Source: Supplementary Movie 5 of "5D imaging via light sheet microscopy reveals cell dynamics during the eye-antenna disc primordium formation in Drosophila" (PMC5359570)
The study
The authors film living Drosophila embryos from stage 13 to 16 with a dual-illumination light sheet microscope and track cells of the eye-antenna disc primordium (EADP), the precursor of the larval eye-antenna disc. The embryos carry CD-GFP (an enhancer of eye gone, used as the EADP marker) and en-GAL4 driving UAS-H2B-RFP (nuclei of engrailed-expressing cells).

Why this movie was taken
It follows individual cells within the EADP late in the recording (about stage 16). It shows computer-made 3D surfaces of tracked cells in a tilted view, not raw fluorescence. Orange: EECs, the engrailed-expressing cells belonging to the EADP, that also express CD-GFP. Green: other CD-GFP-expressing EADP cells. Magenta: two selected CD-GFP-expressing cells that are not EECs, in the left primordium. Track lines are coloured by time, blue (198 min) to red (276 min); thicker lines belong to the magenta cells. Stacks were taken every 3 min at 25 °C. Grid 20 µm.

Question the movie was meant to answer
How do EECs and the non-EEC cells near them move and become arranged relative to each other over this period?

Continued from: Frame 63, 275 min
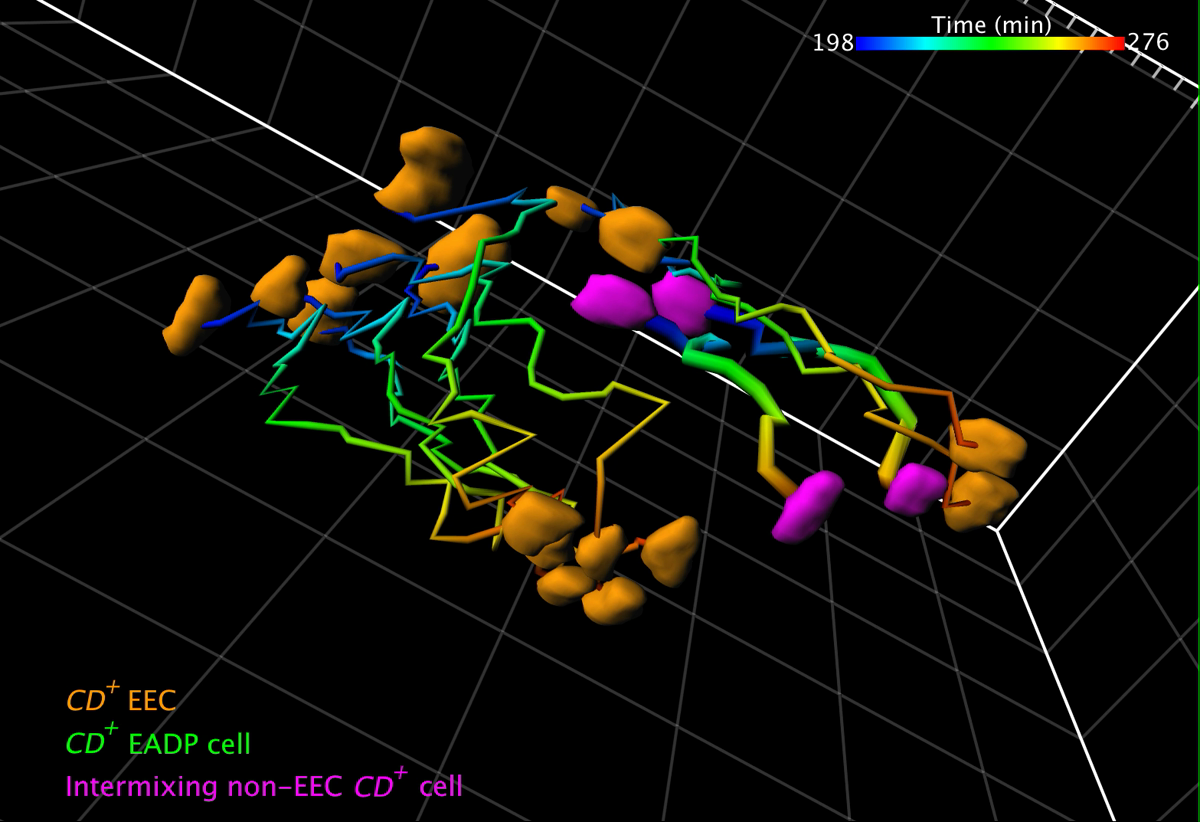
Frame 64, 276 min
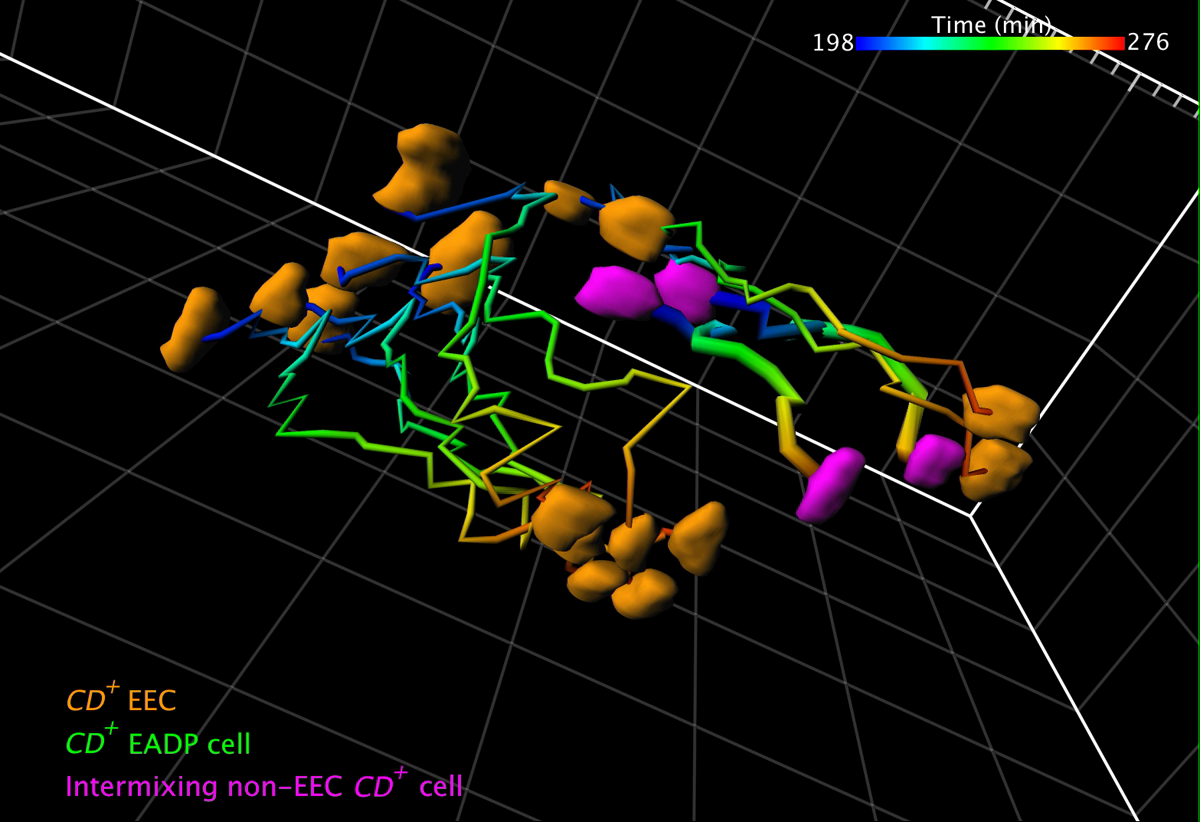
The cells of the left primordium made no new movement: the finished tracks and the overlaid first and last positions only turn with the grid. The order still holds, with both posterior EECs just beyond the leading selected non-EEC and the lagging one farther anterior, toward the anterior EEC cluster.

The two posterior EECs also rearranged relative to each other. They began one behind the other along the body axis and ended nearly level, one dorsal to the other. The initially anterior EEC therefore partly caught up, and by its track it is probably the dorsal one at the end. Their late parallel travel was thus not rigid co-transport throughout, so neighbour slippage is not restricted to the border between identities.

Overall, a mainly posterior drift, probably from head involution, carries everything: about 26 µm on average for the anterior EECs, 20 µm for the selected cells and 34 µm for the posterior EEC pair, with smaller outward and ventral shifts. These unequal distances reorder neighbours and leave non-EECs between two EEC groups. Engrailed expression does not impose a fixed border on these cells here, though EECs tend to end near one another. Whether crawling, junction exchange or tissue pull drives the slippage cannot be read from surfaces and tracks.

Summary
The eye-antenna disc primordium is a group of embryonic head ectoderm cells that rearranges while the head moves inward. All tracked cells here belong to the left primordium, one oblique row of EECs and non-EECs. They share a mainly posterior drift, probably from head involution, while uneven local slippage changes their neighbours. At 198 min (movie clock), two selected non-EECs sit side by side at the posterior edge of the EECs, just ventral to the hindmost one. From 204 to 234 min they separate to about 12 µm; one doubles back, and the hindmost EEC draws level dorsally. From 234 to 252 min the group moves mostly together. By 258 min the hindmost EEC lies between the pair along the body axis. By 270 min the two posterior EECs have overtaken the pair, and at 276 min they finish side by side just beyond the leading selected cell. The other six or so EECs stay anterior and tighten into a cluster, so the gap between the EEC groups grows from roughly 10 to 24 µm, with both selected cells in it. Junction exchange or crawling may drive the slippage, but neither was seen.

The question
Largely answered for these cells. EECs and nearby non-EECs do not keep fixed positions: they move the same general way but at different times and rates. The two posterior EECs travel about 33 to 36 µm and the selected non-EECs about 21 µm, so the order along the body axis reverses and non-EECs end inside the EEC territory. Clock times 234 and 270 min (frames labelled 241 and 249 min) show the pair splitting and then being overtaken; the closing overlay (labelled 271 and 276 min) shows the net change from several angles. The mixing is between groups: the posterior EECs stay together, and an EEC lies between the two selected cells only transiently. A loose border is not surprising, since the eye-antennal disc is reported to set up its anterior and posterior compartments only in mid-larval life (PMC9836018). Only two selected cells, chosen for intermixing, have tracks among non-EECs, and surfaces cannot prove contact.

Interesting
First, cells of both identities turn outward and ventrally together near 258 to 264 min. In the companion dorsal view of this embryo the surrounding Engrailed stripes swing the same way, so a roll or twitch of the whole embryo is the likely cause; what triggers it is unknown. Fixed landmarks, faster imaging and paralysed embryos would test muscle contraction as the trigger. The posterior drift is different, because the overlying stripes move anteriorly meanwhile.

Second, one EEC row becomes two compact groups: the anterior EECs shrink from a spread of about 20 to 11 µm while the posterior two leave. Engrailed-linked adhesion or converging flow could do this. The split and the tightening are fairly sure, selective cohesion is a guess. Tracking all non-EECs with a membrane marker, then removing Engrailed or altering adhesion, would test it.

Third, non-EEC surfaces become steadily more numerous, from about 17 visible at 204 min to 24 at 234 and 40 by 270 min, including a posterior cluster. They might mean progressive recruitment into CD-GFP expression, as the authors report that outer cells of the primordium express it before inner ones, but division, detection or segmentation could contribute; confidence is low. Tracing each cell back with a ubiquitous nuclear marker and measuring its CD-GFP intensity would show whether expression begins then, and would reveal any divisions.

